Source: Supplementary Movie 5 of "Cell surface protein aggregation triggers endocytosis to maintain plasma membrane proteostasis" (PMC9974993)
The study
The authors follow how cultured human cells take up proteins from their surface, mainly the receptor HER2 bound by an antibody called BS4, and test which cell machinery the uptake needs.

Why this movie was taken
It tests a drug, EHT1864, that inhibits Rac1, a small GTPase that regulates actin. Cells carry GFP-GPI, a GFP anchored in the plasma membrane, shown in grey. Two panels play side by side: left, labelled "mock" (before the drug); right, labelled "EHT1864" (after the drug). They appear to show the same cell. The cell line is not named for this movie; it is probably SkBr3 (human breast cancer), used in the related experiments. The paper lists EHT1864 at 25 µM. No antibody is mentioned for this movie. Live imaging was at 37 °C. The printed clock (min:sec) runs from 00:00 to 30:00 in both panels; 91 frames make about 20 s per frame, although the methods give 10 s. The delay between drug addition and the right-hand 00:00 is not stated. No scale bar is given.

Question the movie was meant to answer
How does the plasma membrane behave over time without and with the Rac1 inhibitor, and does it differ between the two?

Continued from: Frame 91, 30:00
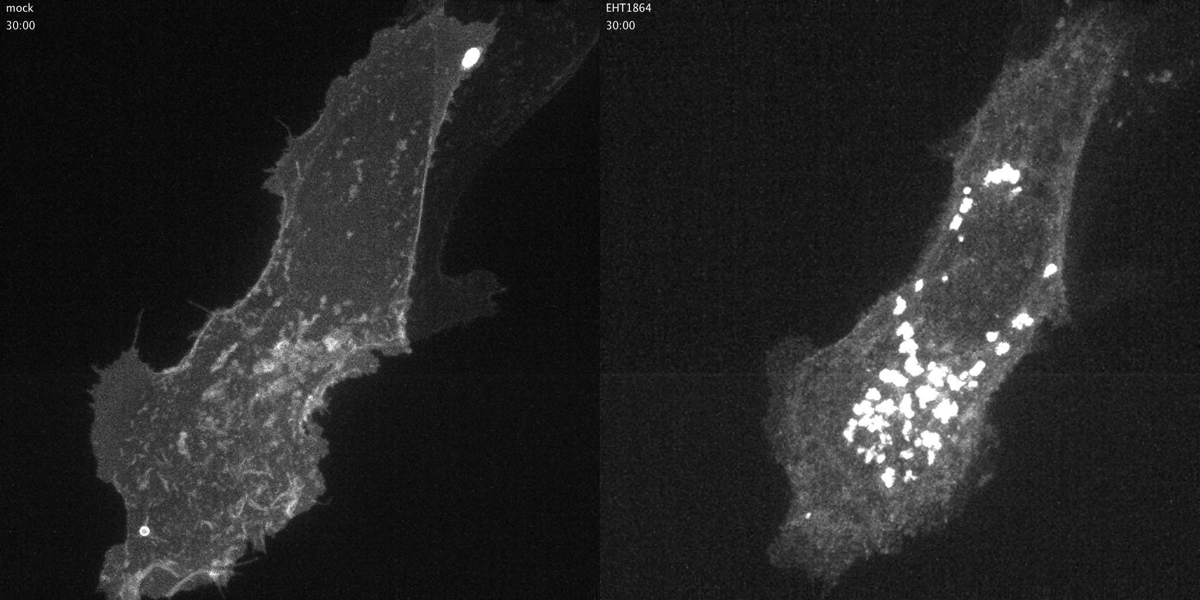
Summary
This probable breast cancer cell continually folds and spreads its plasma membrane, reported by GFP-GPI. Rac1 is known to drive such activity through WAVE, Arp2/3 and branched actin, none of which is labelled here.

Before the drug, the cell carries many ridges at 00:00. By 05:40 the side and tip lobes have spread as flat lamellipodia. The tip lobe regains long ridges from 07:40 and still has them at 17:40; the side lobe holds its place, then withdraws and has given back nearly all its gain by 29:40. Ridges above the nucleus become sparser by 17:40, then partly return, while membrane near the nucleus repeatedly gathers and disperses. An intensely bright body at the narrow end bends into a comma at 13:00 to 13:40 and rounds up again. At the tip-lobe neck, a loop-like fold condenses into a bright spot by 20:20, grows a thin stalk from 23:40 and becomes a dark-centred ring from about 27:00 that lasts to 30:00. It may be a macropinosome, but sealing is unproven.

With EHT1864, the cell has a dim surface and compact, mostly perinuclear GFP-GPI clusters from 00:00. These shift only slightly, and the margin makes small bulges but no visible ruffles through 30:00.

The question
The membrane behaves very differently in the two recordings. Before the drug, it ruffles, spreads, retracts and refolds within minutes. With EHT1864, ruffles and cup-like folds are absent; only small margin changes and minor cluster movements remain. After five minutes the surface texture keeps about 30% of its frame-to-frame similarity before the drug, but about 60% with it, outside the clusters.

The movie answers the descriptive question clearly for this cell, but the causal one only partly. Lost ruffling fits Rac1 inhibition, yet the difference exists by the drug recording's first frame, so its onset was missed. EHT1864 also binds other Rac proteins [PMC5400625]. The two recordings appear to show the same cell, with one dim neighbour and no time-matched vehicle control. Surface signal falls by roughly a third before the drug but rises by about 20 to 40% during the drug recording, so ongoing bleaching does not explain its dimness; focus drift or returning GFP-GPI could explain the rise. In a companion movie without inhibitor, a cell filmed twice still ruffled when its second recording began, although its surface later smoothed. Uptake itself is not measured.

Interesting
First, perinuclear GFP-GPI clusters are present throughout the drug recording but not seen before it, and the neighbour also shows bright spots only with the drug. In other cells, dominant-negative Rac1 does not block the Cdc42-dependent uptake of GPI-anchored proteins [PMC7617178], so internalisation could continue while blocked recycling traps them in endosomes. Alternatively, a deeper focal plane revealed compartments already there; another movie of this study shows bright perinuclear GFP-GPI without inhibitor. I am confident in the difference, moderately in an internal location, and little in the mechanism. Take z-stacks through drug addition and washout, label surface GFP with a non-permeant antibody, and co-stain Rab11 and LAMP1.

Second, the ring carries thin strands, shifts toward the margin and then back by about one diameter, and remains close to a margin that is itself retracting. It could be a tubulating macropinosome or a cup still joined to the surface. My confidence in a membrane-bounded space is moderate, in sealing low. Add fluorescent dextran, wash it out, and take fast z-stacks with a PI3P probe.

Third, neighbouring lobes follow different courses: the tip lobe alternates between flat and ridged states (05:40 versus 17:40), while the side lobe spreads, stalls and retreats. Changing adhesion or local Rac1 activity could set these courses. The behaviours are clear, the cause speculative. Combine a Rac1 biosensor with labelled paxillin and vary substrate adhesiveness.

